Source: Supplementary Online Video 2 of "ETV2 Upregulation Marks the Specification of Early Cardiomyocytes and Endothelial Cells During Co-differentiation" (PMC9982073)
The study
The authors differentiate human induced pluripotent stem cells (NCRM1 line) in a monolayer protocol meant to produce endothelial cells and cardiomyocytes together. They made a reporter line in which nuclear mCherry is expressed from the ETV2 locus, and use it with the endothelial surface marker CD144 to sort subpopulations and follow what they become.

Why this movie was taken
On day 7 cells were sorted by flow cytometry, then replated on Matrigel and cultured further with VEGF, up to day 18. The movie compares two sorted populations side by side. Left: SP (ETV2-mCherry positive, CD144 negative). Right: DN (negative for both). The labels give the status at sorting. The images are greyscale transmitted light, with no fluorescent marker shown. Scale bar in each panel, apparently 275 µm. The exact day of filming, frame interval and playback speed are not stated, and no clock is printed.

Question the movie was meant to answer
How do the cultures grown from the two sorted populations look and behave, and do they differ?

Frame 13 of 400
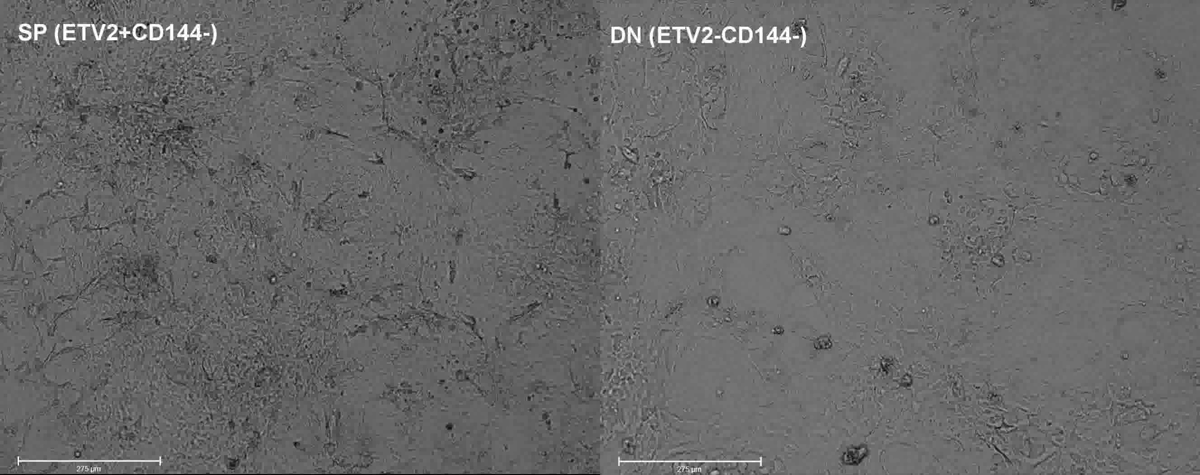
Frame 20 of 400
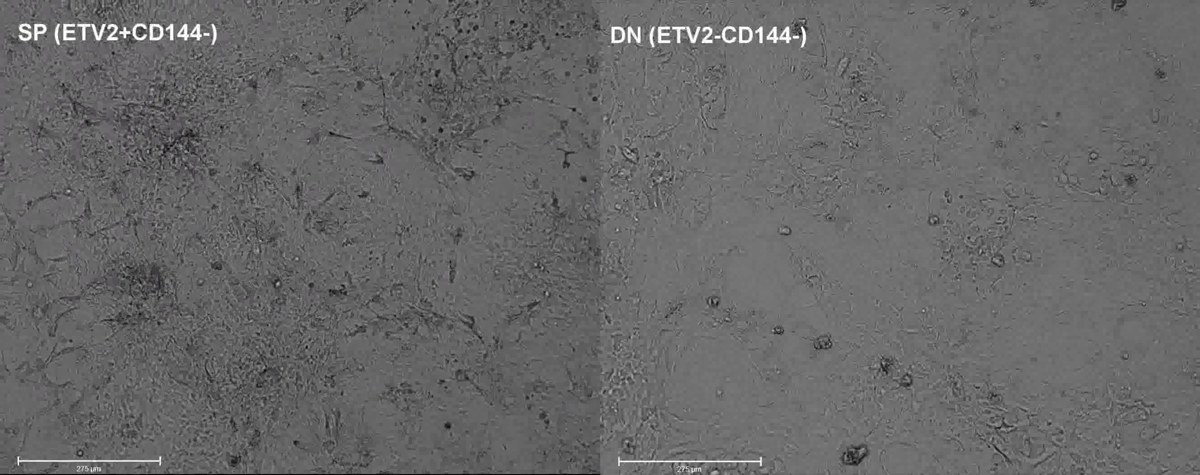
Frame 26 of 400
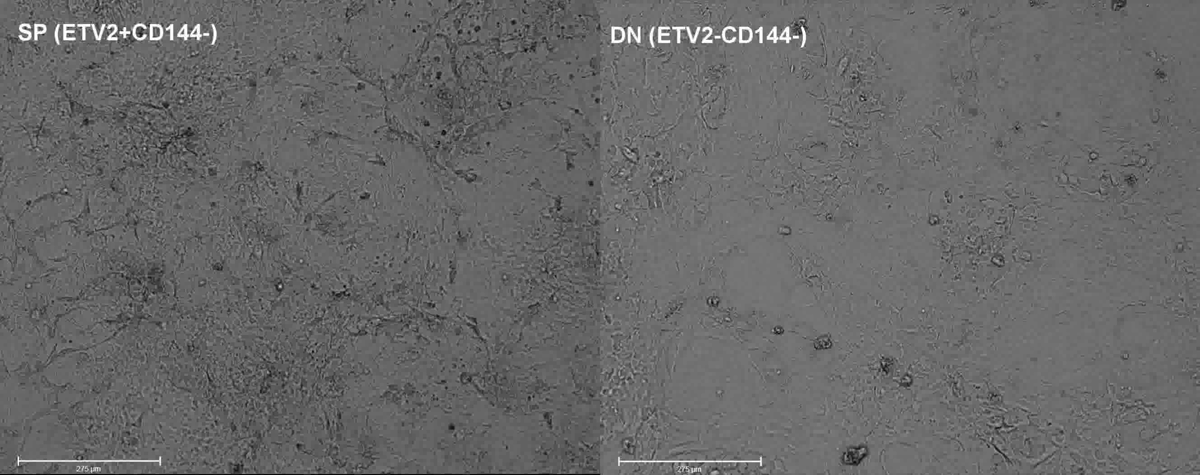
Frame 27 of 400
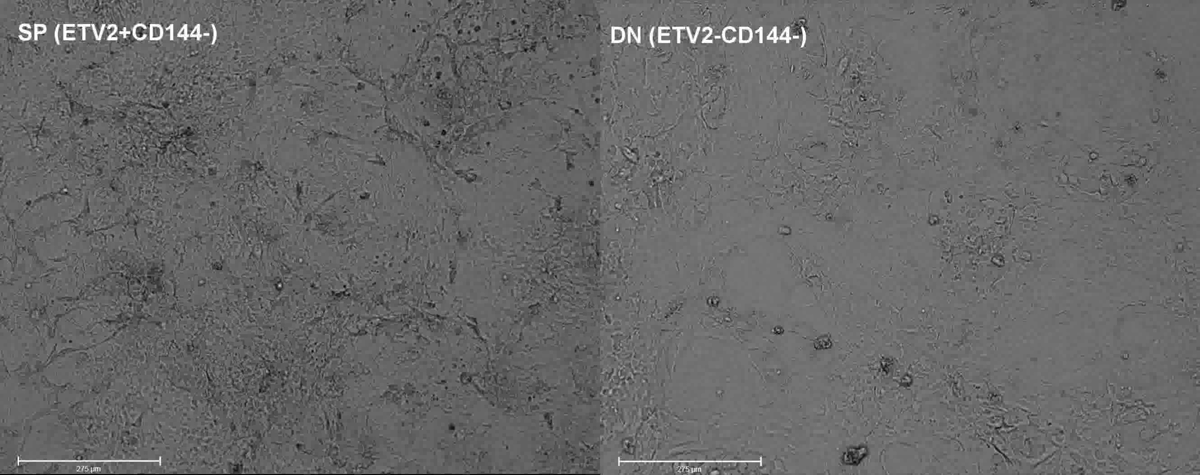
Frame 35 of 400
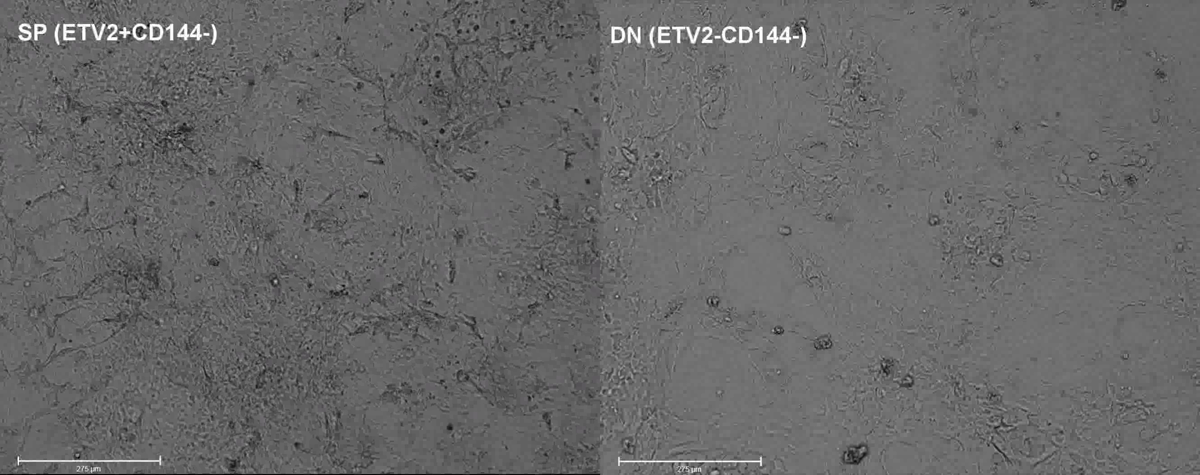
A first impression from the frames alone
Contraction crosses the SP layer very slowly relative to its own beat period, in the same order every time. In the frames, the flank shortens first, the upper patch is tightest at about 17-18, the lower patch at about 18-19 and the crowded area at about 21-22. Onset therefore takes about 5 of 25 frames to cross roughly 0.6 mm, and the order repeats in each beat examined. Lag divided by period does not depend on playback speed. At the conduction speed cited in the summary for iPSC-cardiomyocyte monolayers (about 9-11 cm/s), 0.6 mm would take only a few milliseconds, so a lag of one fifth of a beat would need an impossibly fast rhythm. Inference: impulses pass through sparse, weakly coupled cardiomyocytes mixed with non-muscle cells, follow a winding path, or are handed on mechanically when one region stretches the next. Excitation could be faster than the motion suggests if late regions are first stretched and only then shorten.

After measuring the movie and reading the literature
Each beat crosses the heart-cell sheet slowly
In one filmed sheet of stem-cell-derived heart cells, the upper left reached its tightest point about a third of a beat before a crowded area two thirds of a millimetre away in all 15 beats measured; the cause was not tested and the source paper passages read do not mention it.

What could not be tested comes first. The movie has no clock and no voltage, calcium or drug arm, so the cause of the lag and its speed in real units stay open. The sample is one SP field.

In that field the sheet does not tighten all at once. Optical flow, checked with a synthetic shift, gives a beat of 25.6+-0.9 frames. The flank reaches its tightest point 7.7 frames before the crowded area, about 30% of the beat over 0.68 mm, in 15 of 15 beats; at half-shortening the gap is 6.3 frames. The timing of deformation across blocks fits a plane running right and down (R2 0.84, 3.2 mm per beat), and the map recurs in 15 of 15 beats.

Several measurements limit this. The lower patch tightens before the upper in 15 of 15 beats, opposite to the first reader. The upper patch and crowded area do not differ at half-shortening. Time of fastest shortening does not separate flank from crowd, and my first onset measure gave R2 of only 0.17. A single time course shared by all tissue fails to mimic the data (spread 0.96 against 6.46 frames), but two time courses recover part of it (R2 0.69, 2.7 frames). The lag between extremes is solid; a smooth travelling front is less so. The codec refresh is not locked to the beat.

For cause, slow electrical spread through a mixed layer, about half cTnT-positive, is favoured only modestly. Its main rival is nearly simultaneous excitation with regionally different twitches: on rigid dishes, published monolayers move in varied, multiphasic ways although action potentials match, and contraction order need not follow excitation. Stretch hand-on is unlikely: the crowd is not stretched before shortening, although the noisy upper box shows a little. An off-field re-entrant loop cannot be excluded.

The DN panel gives mixed support. One cluster lags another by 5.1+-0.5 frames over 0.57 mm in 10 of 10 beats, but another 0.44 mm away lags only 1.1.

The implied mechanical speed, 0.3 cm/s at 1 Hz or 1.3 cm/s at 4 Hz (inference), is below about 20 cm/s in dense monolayers, but it is not a conduction velocity. The source passages, Figure 4, Figure S6 and Table S1 mention only a contracting sheet and isolated clusters. Regional contraction order in such cultures is known; this is one unreported instance.

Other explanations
1) Nearly simultaneous excitation, with lag made by regional differences in twitch strength and duration on a rigid dish (~35%). FOR: published hiPSC monolayers show multiphasic local motion although action potentials in the same areas match; upper and crowd share a half-shortening time but differ by 2.6 frames at peak; two time courses give R2 0.69. AGAINST: they give a spread of only 2.7 of 6.5 frames, and flank and crowd differ at half-shortening. 2) Re-entrant wave with its loop off-field, at a fast rate (~7%). FOR: rate unknown; 3.2 mm per beat is near the ~3 mm implied by one wave in a 1-mm hiPSC ring (perimeter arithmetic mine). AGAINST: no rotation seen. 3) Mechanical hand-on by stretch (~5%). AGAINST: crowd pre-stretch is negligible. FOR, weakly: the upper patch shows some stretch before its trough (+0.011+-0.004 vs -0.031), in a noisy box, and the flank +0.006 vs -0.015. 4) Codec or drift artefact (~1%): not phase-locked. 5) Passive displacement from one site: rejected by the rank-1 null. Winding path or sparse coupling: untested.

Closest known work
Nearest: PMC7511828 (passages opened): motion vectors with field potentials in hiPSC-CM sheets; excitation spreads one way, contraction starts at several sites and need not follow the electrical order. Same: regional order of contraction in transmitted-light video. Differs: electrical reference, dense sheet. What is left as new is only this instance: cells from the ETV2+CD144- sort, with a lag of about a quarter to a third of a beat over 0.68 mm. PMC9299844 (opened): start-time maps on rigid dishes, 0-40 ms scale for a 300 um field, 38 ms 10-90% spread in one condition, though another heat map runs 0-600 ms; comparison with this movie needs its frame rate. PMC7031392 (opened): traveling waves in hiPSC rings, one in a 1-mm ring. PMC5570338 (opened): ~19-20 cm/s in dense monolayers. PMC13586264 (opened): label-free contraction wavefronts, simulations at 80 mm/s. PMC9830584 (opened): label-free mechanical-wave mapping; about twofold higher CV in warm medium than in room-temperature Tyrode's. PMC10487143 and PMC10480244 were opened and gave no usable speed.

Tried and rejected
A first onset measure (50% rise of strain amplitude) gave a patchy map, R2 0.17, with one beat's fitted speed far off (29 mm per beat against 5-10 in the others); I replaced it after seeing it, reasoning that regions are multiphasic. The replacement mixes shortening and relengthening, so signed area strain was used for regional order. Fastest-shortening time was too unstable to use and did not support the order. First optical-flow run returned no result. Displacement phase: gradient with R2 0.44, cannot separate passive motion. Pre-stretch test: negative in the crowd, weakly positive in the noisy upper box. Not run: passive null in DN.

